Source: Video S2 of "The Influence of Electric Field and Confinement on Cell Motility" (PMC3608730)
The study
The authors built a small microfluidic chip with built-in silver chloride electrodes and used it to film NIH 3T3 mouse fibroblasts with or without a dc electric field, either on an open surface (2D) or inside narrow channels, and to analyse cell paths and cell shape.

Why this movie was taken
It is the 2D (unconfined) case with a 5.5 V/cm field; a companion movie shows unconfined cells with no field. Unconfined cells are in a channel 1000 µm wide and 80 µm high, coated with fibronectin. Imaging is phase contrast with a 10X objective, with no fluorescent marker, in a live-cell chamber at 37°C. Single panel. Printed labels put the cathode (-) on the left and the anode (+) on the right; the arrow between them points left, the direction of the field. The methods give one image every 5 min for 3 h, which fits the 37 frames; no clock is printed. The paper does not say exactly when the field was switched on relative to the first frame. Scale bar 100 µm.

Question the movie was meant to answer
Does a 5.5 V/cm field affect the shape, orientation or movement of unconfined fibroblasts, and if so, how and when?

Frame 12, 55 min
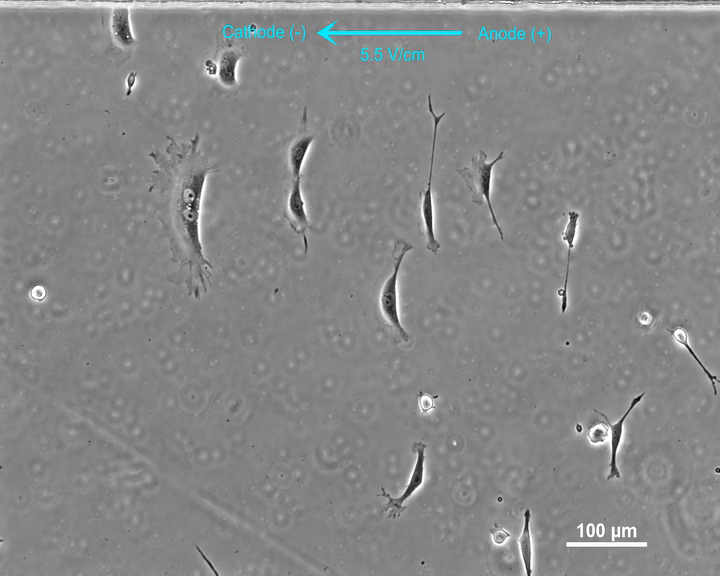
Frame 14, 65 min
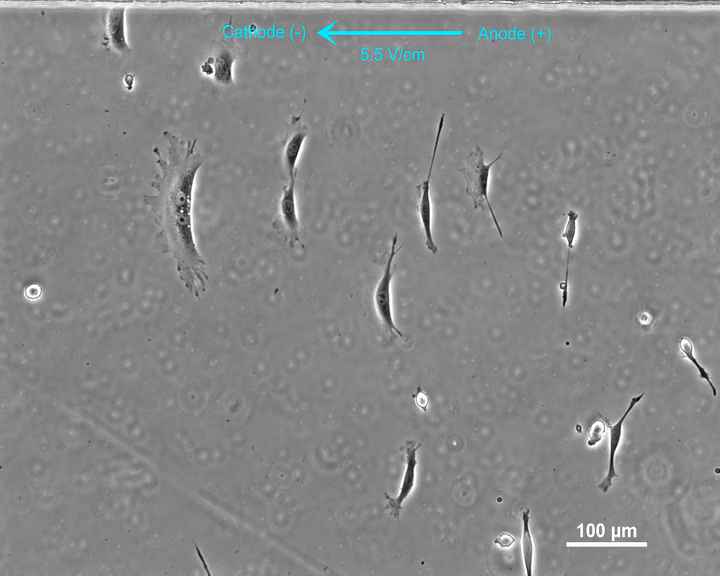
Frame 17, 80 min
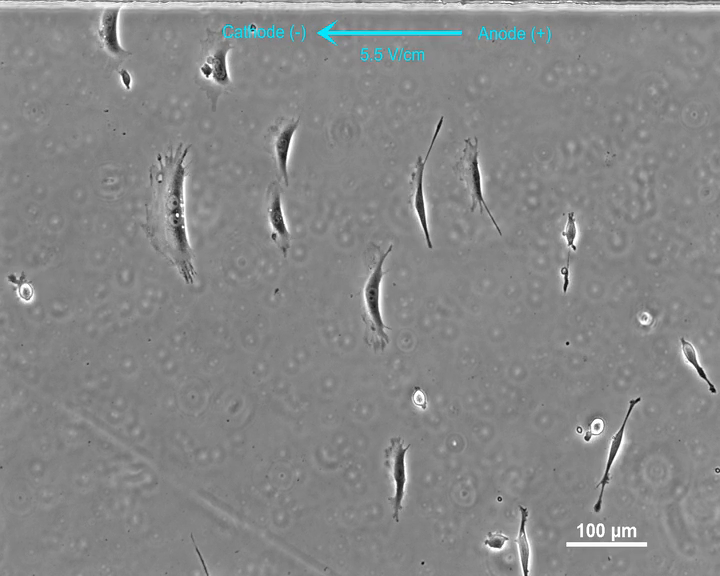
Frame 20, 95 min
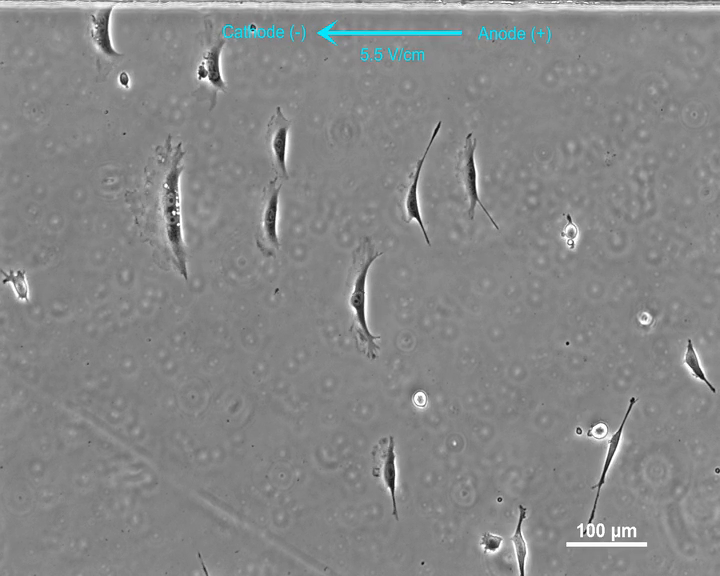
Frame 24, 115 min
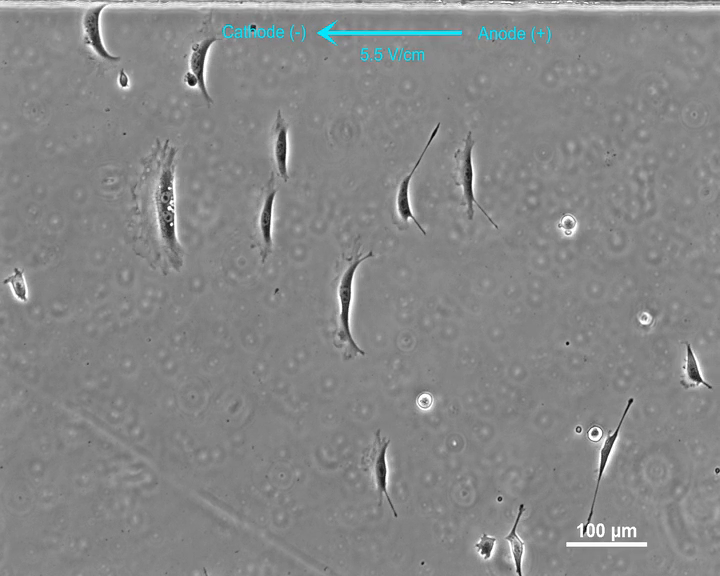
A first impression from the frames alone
Speed falls while cathodal orientation holds. Seen: the central cell moved about 2 µm/min until about 55 min, then about 0.7–1.1 µm/min. The large flat cell slowed after 65 min. Both kept a cathode-facing convex side across the field. The wall cell and upper spindle did not slow in parallel, so a chamber-wide decline does not explain it simply. Inference: direction sensing and the traction or protrusion that sets speed may be separable, and only the second may adapt or tire.

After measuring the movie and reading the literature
Cells in a field slow but stay aligned
In one three-hour movie, 9 of 10 tracked mouse fibroblasts crawling toward the negative electrode slowed, typically to about a third of their earlier drift speed, while staying turned across the field, but the tests that would tell cell adaptation from a fading field or worsening conditions were not done.

The deciding tests are missing: no logged current, no field reversal after slowing, no medium exchange. What follows is a description of one movie with an untested cause.

Fibroblasts in a dc field turn across it, build a broad front toward the cathode and crawl that way. The first reader saw two cells slow while keeping that posture, and took others as evidence against a shared cause.

The slowing is real and wider than claimed: 9 of 10 tracked cells slow, median late/early ratio 0.28. The central cell drops from 1.88 to about 0.7 µm/min, the large cell from 1.22 to 0.2-0.3. The upper spindle (0.98 to 0.13) and, less strongly, the wall cell (1.07 to 0.65) slow as well, which removes the reader's main argument. The nine-cell mean falls from 1.15 to about 0.36 with a time constant near 46 min, while the mean axis goes from 76° to 84° and stays at 85-87°.

Several measurements limit this. The early peak contains a spike at 35-45 min that shape change may inflate. Step directedness falls from 0.92 to 0.70, and total speed ends at 0.51, about twice the no-field movie's 0.25: the boost shrinks but does not vanish. In channels at the same nominal field the mean falls only from about 0.95 to 0.75; 6 of 10 tracks slow, 2 do not change and 2 speed up.

The no-field movie does not slow (12 cells), so imaging alone is unlikely. I favour partial adaptation of the speed response at 40%. A weakening field remains serious, since a constant voltage was applied without a published time trace, as does deterioration, since a spindle rounds up. That speed and direction sensing are separable is not tested here.

The source paper reports half of this: alignment and directedness rise and hold to 180 min. Fig 5A appears to show this movie's lower cell, a less slowed one. No speed-versus-time plot appeared in Fig 2, 3, 5, S1 or S5; Fig 1, 4 and S2-S4 were not opened. The paper already proposes separate pathways, because a weak field aligns cells without speeding them.

The nearest known result is the transient speed response of MDCK sheets under constant field. There, speed also relaxes faster than direction once the field is off. What remains new is a similar decline in nine sparse fibroblasts in one movie: a modest case of a known kind.

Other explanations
1. The real field weakened (about 25%). For: slowing shared by 9 of 10 cells; constant voltage, not current, was applied through AgCl/agarose; late cathodal speed 0.36 is near the paper's 0.40 µm/min total speed at 2.2 V/cm. Against: four-point verification and six-hour electrode capacity are stated, without a time trace; late axis 85-86° exceeds the paper's 71.5° at 2.2 V/cm, although alignment may lag; S4 keeps most of its speed, in a different device.

2. Field-dependent deterioration: heat, pH, electrode products, spent medium (about 20%). For: at least one spindle on the right retracts into a round cell by about 85-90 min (supplied sheets); the large cell's lamella shrinks late. Against: tracked cells stay attached and aligned. S1 does not decline, but it carries no current and so does not exclude this.

3. Shape transient (about 10%): early speed includes tail release and body rotation. For: speed spike at 35-45 min, when the central cell's tail retracts. Against: cathodal speed keeps falling from 60 to 150 min, when mean axis is already 84-87°.

4. Measurement artefact (under 3%): drift, repeated frames and a one-cell effect are excluded.

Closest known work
Nearest: PMC11186957 (opened). It says MDCK sheets respond strongly but transiently, slowing after about one hour under constant field, and models it as excitation-adaptation. Same: rise then decline of cathodal/field-directed speed on an hour scale. Differs: epithelial sheet. Left as new: a description of a similar decline in 9 of 10 sparse 3T3 cells that keep a perpendicular axis, in one movie, cause untested.
PMC8962779 (opened): MDCK speed relaxes about five times faster than directionality (about 30 v 160 min). Differs: after the field is off, in a tissue.
PMC6679393 (opened): Dictyostelium speed and directionality are genetically separable (Gβ, RasG). Differs: speed stays maximal during the field.
PMC11231101 (opened): 3T3 at 3 V/cm; MEK and ROCK inhibitors alter motility with directionality kept, PI3K inhibitor lowers directionality with speed kept. Differs: whole-run averages in passages read.
PMC11980103 (opened): 3T3 biphasic response, about direction and receptors.
PMC10452584 (opened): bronchial fibroblasts move more slowly in a field, ascribed to perpendicular alignment. Differs: anodal; no time decline in passages read.
PMC4598171 (opened) and PMC5356249 (opened): no speed time course in passages read.

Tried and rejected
The claim that wall cell and upper spindle keep their speed: rejected, both slow. A one-cell effect: rejected by leaving out the central cell. Threshold artefact: rejected for the cells that stayed tracked. Return to the no-field baseline: rejected, late total speed is still about twice S1 measured the same way. Background shifts of up to 11 px in frames 6-9: read as a cell leaving the test patch, since they return to 0.2 px and the wall strip stays at 0. A first tracking pass merged the pair and was replaced. S4 pixel change was confounded by duplicate frames (37 unique of 90), and block matching there gave mixed channels, so kymographs were tracked. S3's falling pixel change reflects changing background too and was not used.

